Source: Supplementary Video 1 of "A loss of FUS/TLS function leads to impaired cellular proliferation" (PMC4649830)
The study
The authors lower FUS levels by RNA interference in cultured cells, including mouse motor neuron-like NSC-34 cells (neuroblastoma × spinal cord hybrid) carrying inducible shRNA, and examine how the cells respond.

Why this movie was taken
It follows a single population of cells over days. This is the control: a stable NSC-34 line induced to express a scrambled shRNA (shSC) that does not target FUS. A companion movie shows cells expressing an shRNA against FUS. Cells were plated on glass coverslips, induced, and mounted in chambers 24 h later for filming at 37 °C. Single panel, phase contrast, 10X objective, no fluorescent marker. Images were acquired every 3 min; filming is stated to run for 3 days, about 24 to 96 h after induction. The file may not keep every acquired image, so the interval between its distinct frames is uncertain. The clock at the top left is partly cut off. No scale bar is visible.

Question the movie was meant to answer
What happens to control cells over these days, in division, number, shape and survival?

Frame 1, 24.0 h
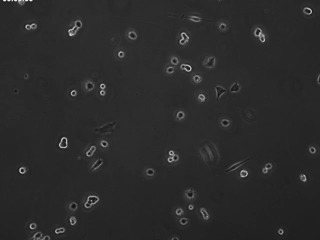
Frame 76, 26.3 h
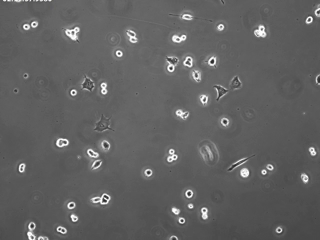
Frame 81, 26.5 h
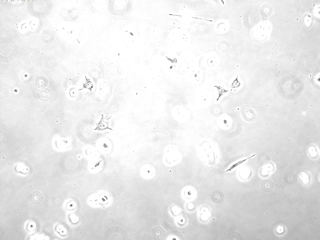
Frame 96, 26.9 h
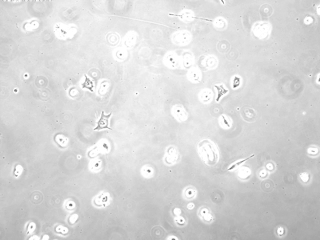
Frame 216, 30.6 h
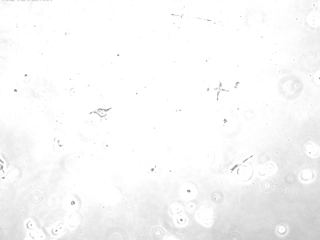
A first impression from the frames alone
One small area of the culture stays spread for more than two days while most cells elsewhere stay round. Seen: flat cells occupy this area at 24 h. The star cell divides there and its daughters re-spread by about 32-34 h. Flat or spindle cells are present at almost every later sampled time through about 80 h, and the long-process cell arises there. Most of the field stays rounded until about 79-81 h. Inference: either a well-spreading lineage passes on an adhesive state, or its cells condition the glass with matrix so that successors also spread. Either would make the late general flattening a delayed version of something already established locally. The notes treat these cells one by one and do not point out that the area persists.

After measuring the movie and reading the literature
A flat cell family persists among round cells
In a dish where most cells stay round for over two days, one small patch holds flattened cells throughout, largely because two flat founder cells left mostly flat descendants there, but this is one family in one dish and some other flat cells gave round daughters.

Most control NSC-34 cells in this movie stay round on glass for over two days, then flatten together. The first reader noticed one small area, right of and above centre, that keeps flat cells throughout. That is correct for this one patch. Readable sampled frames show at least one flat or spindle cell from frame 1 to about 1817, though only just at frames 201-245. In the stable-exposure stretch (frames 669-1409) the patch held substantial spread area in 62 of 62 samples. Its spread fraction was 58%, against a maximum of 34% in 114 density-matched windows. It ranks only 28th of 531 on spread fraction if density is ignored, and it was picked because it looked persistent.

The test a heritable state needs did not support it. Three of four divisions of flat mothers in the patch gave promptly and lastingly flat daughters; elsewhere, across both movies, two of five did (p = 0.52). One of those five lost flatness in both daughters within hours.

What can be seen is descent. Star cell A gives two flat daughters; one stays flat about 20 hours and gives two more. Its neighbour B gives daughters that round up for about five hours, then flatten beside A's daughter; one later gives two flat cells. One identity is slightly uncertain. So the patch is largely a family. Not wholly: three of four daughters of two round mothers next to it also flattened. In contrast, 0 of 14 initially round founders or groups elsewhere held clearly flat cells in most samples to frame 657.

Cause is untested. Conditioned glass cannot be excluded. Inside the patch, ground vacated by spread cells favoured spread cells later (0.55 v 0.14 after 5.8 h), but on only two independent tiles and with relatives re-occupying. Outside, there was a small difference at 1.9 h and none at 3.8 or 5.8 h. Round cells also occupied ground in the patch that flat cells had used. Contact between flat neighbours fits too.

The idea that the patch is an early version of the late flattening is not supported: that change is field-wide after about frame 1821, and flat cells appear elsewhere earlier.

The knockdown movie does not clearly repeat the pattern (best window 73%). The source passages and Figure 4 treat division and cell number only. The nearest work I opened shows daughters re-spreading into the mother's footprint; what is left is a longer, lapsing example in one family. Real, but ordinary.

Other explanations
1. Conditioned glass. Probability 0.15 as main cause. For: 3 of 4 daughters of two round mothers beside the family flattened. Inside the patch, ground vacated by spread cells was re-occupied by spread cells more often than ground vacated by round ones: 0.61 v 0.29 at >=1.9 h (time-stratified difference 0.19, -0.10 to 0.50), 0.54 v 0.25 at >=3.8 h (0.05, -0.02 to 1.0), 0.55 v 0.14 at >=5.8 h (0.26, 0.14 to 1.0). These go against my reading but rest on 4, 3 and 2 tiles, and relatives of the same family can re-occupy the ground. Against: outside the patch there is no difference at >=3.8 h (0.11 v 0.09; 0.02, -0.09 to 0.15) or >=5.8 h (0.13 v 0.10; 0.03, -0.10 to 0.17); at >=1.9 h there is one (0.14, 0.01 to 0.27), possibly the same cells returning. Round cells also sat about 617-845 on ground flat cells had used. Not excluded.
2. Contact with flat neighbours, or a pre-existing better patch of glass. Probability 0.15. For: B's daughters and the round neighbours' daughters flatten next to flat cells. Not separable in one field.
3. Chance plus choosing the most persistent window. Probability 0.20. Several flat founders, one family persisted; 3 of 4 v 2 of 5 divisions is compatible with no difference.
4. Exposure, drift or focus artefact: rejected. Individual cells are followed through exposure changes, and the window comparison uses the stable part.
5. Early version of the late flattening: not supported. That change is field-wide after about frame 1821, and flat cells arise elsewhere earlier.

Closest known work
Nearest: PMC7614879 (opened at passages): daughters re-spread along retraction fibres to re-occupy the mother's footprint; MCF10A cells. Same: local memory of spread shape through one division. Left as new: only a description of one NSC-34 family staying mostly flat for about two days among round cells, with lapses.
PMC8257581 (opened at passages): MDCK cells leave fibronectin/laminin footprints that increase spreading of later cells. Same: conditioned substrate. Differs: tested by re-plating; not shown here.
PMC2647534 (opened at passages): poorly adherent clumping N-type and large flat S-type human neuroblastoma lines. Same: round/flat types. Differs: markers, no live lineage.
PMC6039982 (opened at passages): A549 sister cells share features and fate. Differs: toxin response.
PMC8334291, PMC8230375 (not opened, openings only): N/S mixtures and cell-state plasticity in neuroblastoma.

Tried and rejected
Two earlier segmentations missed flat cells or picked up background. A drift check on debris gave erratic shifts, probably because cells cross the patch, and was not used. The first footprint test gave 0.30 v 0.10 outside the group; excluding debris sites and stratifying by time reduced it at 1.9 h and it vanished at 3.8 and 5.8 h; inside the patch it stayed positive but on 2-4 tiles. A companion-movie run crashed and was redone. The window comparison covers frames 669-1409 only: earlier exposure swings and later crowding make the classifier unreliable. Divisions were found by eye in sampled frames, not by exhaustive tracking. Round founders were viewed in fixed crops, so some identities are uncertain and their divisions were not tallied.

